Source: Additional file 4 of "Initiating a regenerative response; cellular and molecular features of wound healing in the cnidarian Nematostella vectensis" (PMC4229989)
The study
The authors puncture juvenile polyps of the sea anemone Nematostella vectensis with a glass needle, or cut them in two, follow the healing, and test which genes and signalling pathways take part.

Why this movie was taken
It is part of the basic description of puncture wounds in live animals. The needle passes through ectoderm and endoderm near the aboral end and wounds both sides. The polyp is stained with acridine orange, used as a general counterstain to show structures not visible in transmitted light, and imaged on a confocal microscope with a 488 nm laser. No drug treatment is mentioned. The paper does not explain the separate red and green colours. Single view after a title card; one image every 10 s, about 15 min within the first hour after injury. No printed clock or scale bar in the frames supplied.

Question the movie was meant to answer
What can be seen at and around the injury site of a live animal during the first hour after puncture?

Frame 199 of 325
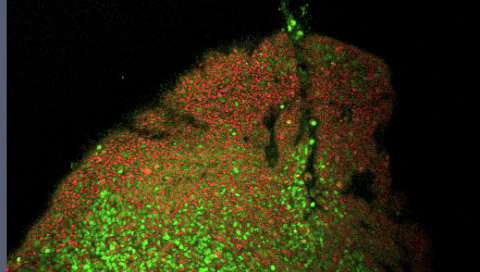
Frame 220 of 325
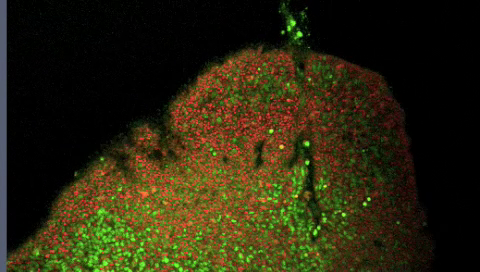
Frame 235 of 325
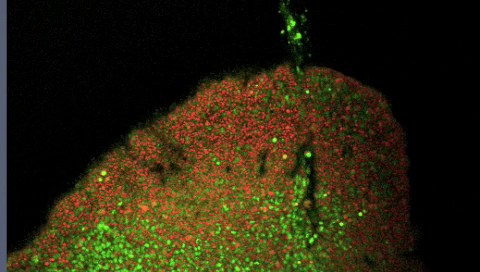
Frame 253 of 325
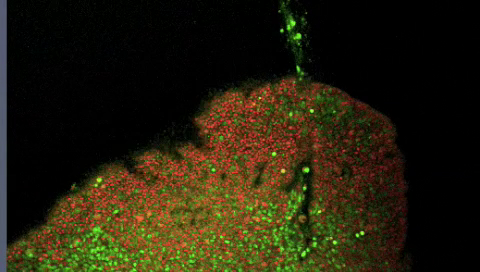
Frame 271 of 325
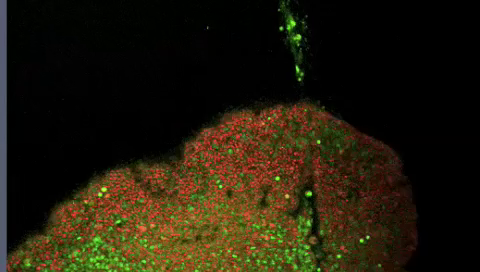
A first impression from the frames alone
The retreating wall may lay down part of the strand rather than only uncover it. Seen: the outer cluster keeps its place. The stretch below it looked dark when it crossed the wall (121-220). Bright bodies then show there just as the edge passes (about 235-263), stay fixed, and are followed by a fainter tail with specks (298-325). I cannot find the lowest bright body at the same place in the earlier dark track. Inference: the notes favour uncovering of a finished strand. A wall that drags cells or secretion out of the wound and leaves them as it withdraws would look the same, and would explain why stained bodies replace a dark line and why the visible tail lengthens. A strand hidden outside the optical plane is the main rival.

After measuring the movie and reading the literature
Part of wound strand predates the wall's withdrawal
Two of the three bright bodies that seem to be left behind as a wounded sea anemone withdraws were already at the same spot, dim against the tissue, before the body edge reached them, so the animal is probably sliding away from an existing strand rather than laying it down.

First, what could not be shown: one optical plane cannot settle depth; the lowest bright body and the faint tail were not securely found before the wall edge reached them; and the other movies offer no second case. Everything below is one strand in one animal.

A punctured Nematostella polyp slides away from a green-stained strand running out of its wound. The first reader saw a dark line across the wall, then bright bodies appearing there as the edge passed, then a lengthening tail, and suggested that the wall lays these down.

For two of the three bodies the pixels show otherwise. An oblique body with a smaller companion, beside a round dark hole, is already visible in frame 128 and stays at the same place until it clears the edge. Two of two tracked wall cells moved about 74 px by frame 264 while the pair shifted no more than 2 px. Averaging the 16 moving exposures, which should blur anything riding with the wall, leaves both bodies (z 6.8 and 6.1) and the hole (z -6.4) standing out. A template of the pair is the best match at that site in 4 of 5 non-overlapping averages. In single exposures it is best in only 8 of 17, though at or above the 99th percentile in 13 of 17, with weak spells in 201 and 213-219. So these two bodies were stationary and present while tissue flowed past them.

The lowest body is different: z is 2.5 and it reaches only the 72nd-92nd percentile in blocks, despite a faint dot by eye. There the first reader's statement stands.

All bodies brighten on clearing. Loss of surrounding tissue, focus change, or real gain of stain could each do this; the cause is untested.

The tail is open. None of 8 late specks is shown to pre-exist. Yet its sites are nearly dark just after the edge leaves and brighten two- to four-fold as the wall moves a further 50 px or so. Material laid down at the edge should be brightest at once. Focus change or drifting specks fit better; a drawn thread remains possible, and the outer second spot does creep about 7 px towards the wall.

The paper already describes a sticky mucus-like residue with cellular debris left from the injury site, and Figure 2D shows the strand crossing the wall. Debris plugs at cnidarian wounds are known from coral.

Verdict: the retreat and the brightening are real; the claimed prior absence is wrong for two of three bodies; uncovering of an existing residue is the best reading. Interest is low.

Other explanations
1. Wall deposits B1 and B2 as it passes, about 4%. For: brightening coincides with the edge. Against: both are at that place in the first held image and through the wall's movement.
2. Wall deposits B3, about 15%. For: not securely found beforehand (z 2.5; 72-92 percentile in blocks). Against: a dot is faintly visible near the same place in frames 128-183, and B3 is fixed beside two bodies that pre-exist.
3. Thin tail drawn or shed from the retreating wound, about 25%. For: 0 of 8 tail specks shown to pre-exist; the outer second spot creeps with the wall. Against: tail sites are near-dark right after the edge clears and fill in only when the edge is up to about 60 px away.
4. Specks drifting in the water, or focus change, make the tail appear, about 60% together. For: late filling; some specks appear to drift towards the wall (a check picture); irregular speck series. Against: no independent focus measure.
5. Compression or display artefact, <5%.

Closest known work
Nearest: PMC4229989 (source; passages read): the same residue with debris, left by a moving animal. What is left as new is only the timing detail that two bodies precede the edge.
PMC3161096 (opened): coral Porites wound plug of expelled dead tissue and debris within the first hour, citing Young 1974 for debris and mesogloeal fibres on Calliactis wounds; similar material, fixed histology, no live strand.
PMC4691047 (opened): Nematostella bisection; mentions only that massive mucus production could hinder leakage at a wound.
PMC5735930 (opened): live Clytia wounds; no match for mucus, debris, extruded material.
PMC10620158, PMC13329811 (not opened, listed): Clytia wound closure.

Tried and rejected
Kymograph: the pair is faint before clearance in maximum projection because tissue speckle competes, probably why the first reader missed it. Larger three-body template: unstable in 200-221. Running median: exposures not independent, so repeated with single exposures and non-overlapping blocks, which weakened the count to 8 of 17 and 4 of 5. Single-body test: B1 and B2 recovered, B3 not. Tail specks: none shown to pre-exist. My earlier wording that the bodies preceded clearance by 'at least 35 exposures' was too high and is withdrawn: from frame 184 to clearance at about 252 is about 23 exposures. Automatic wall-edge detection failed in some frames (left column), so the right-side edge was used.

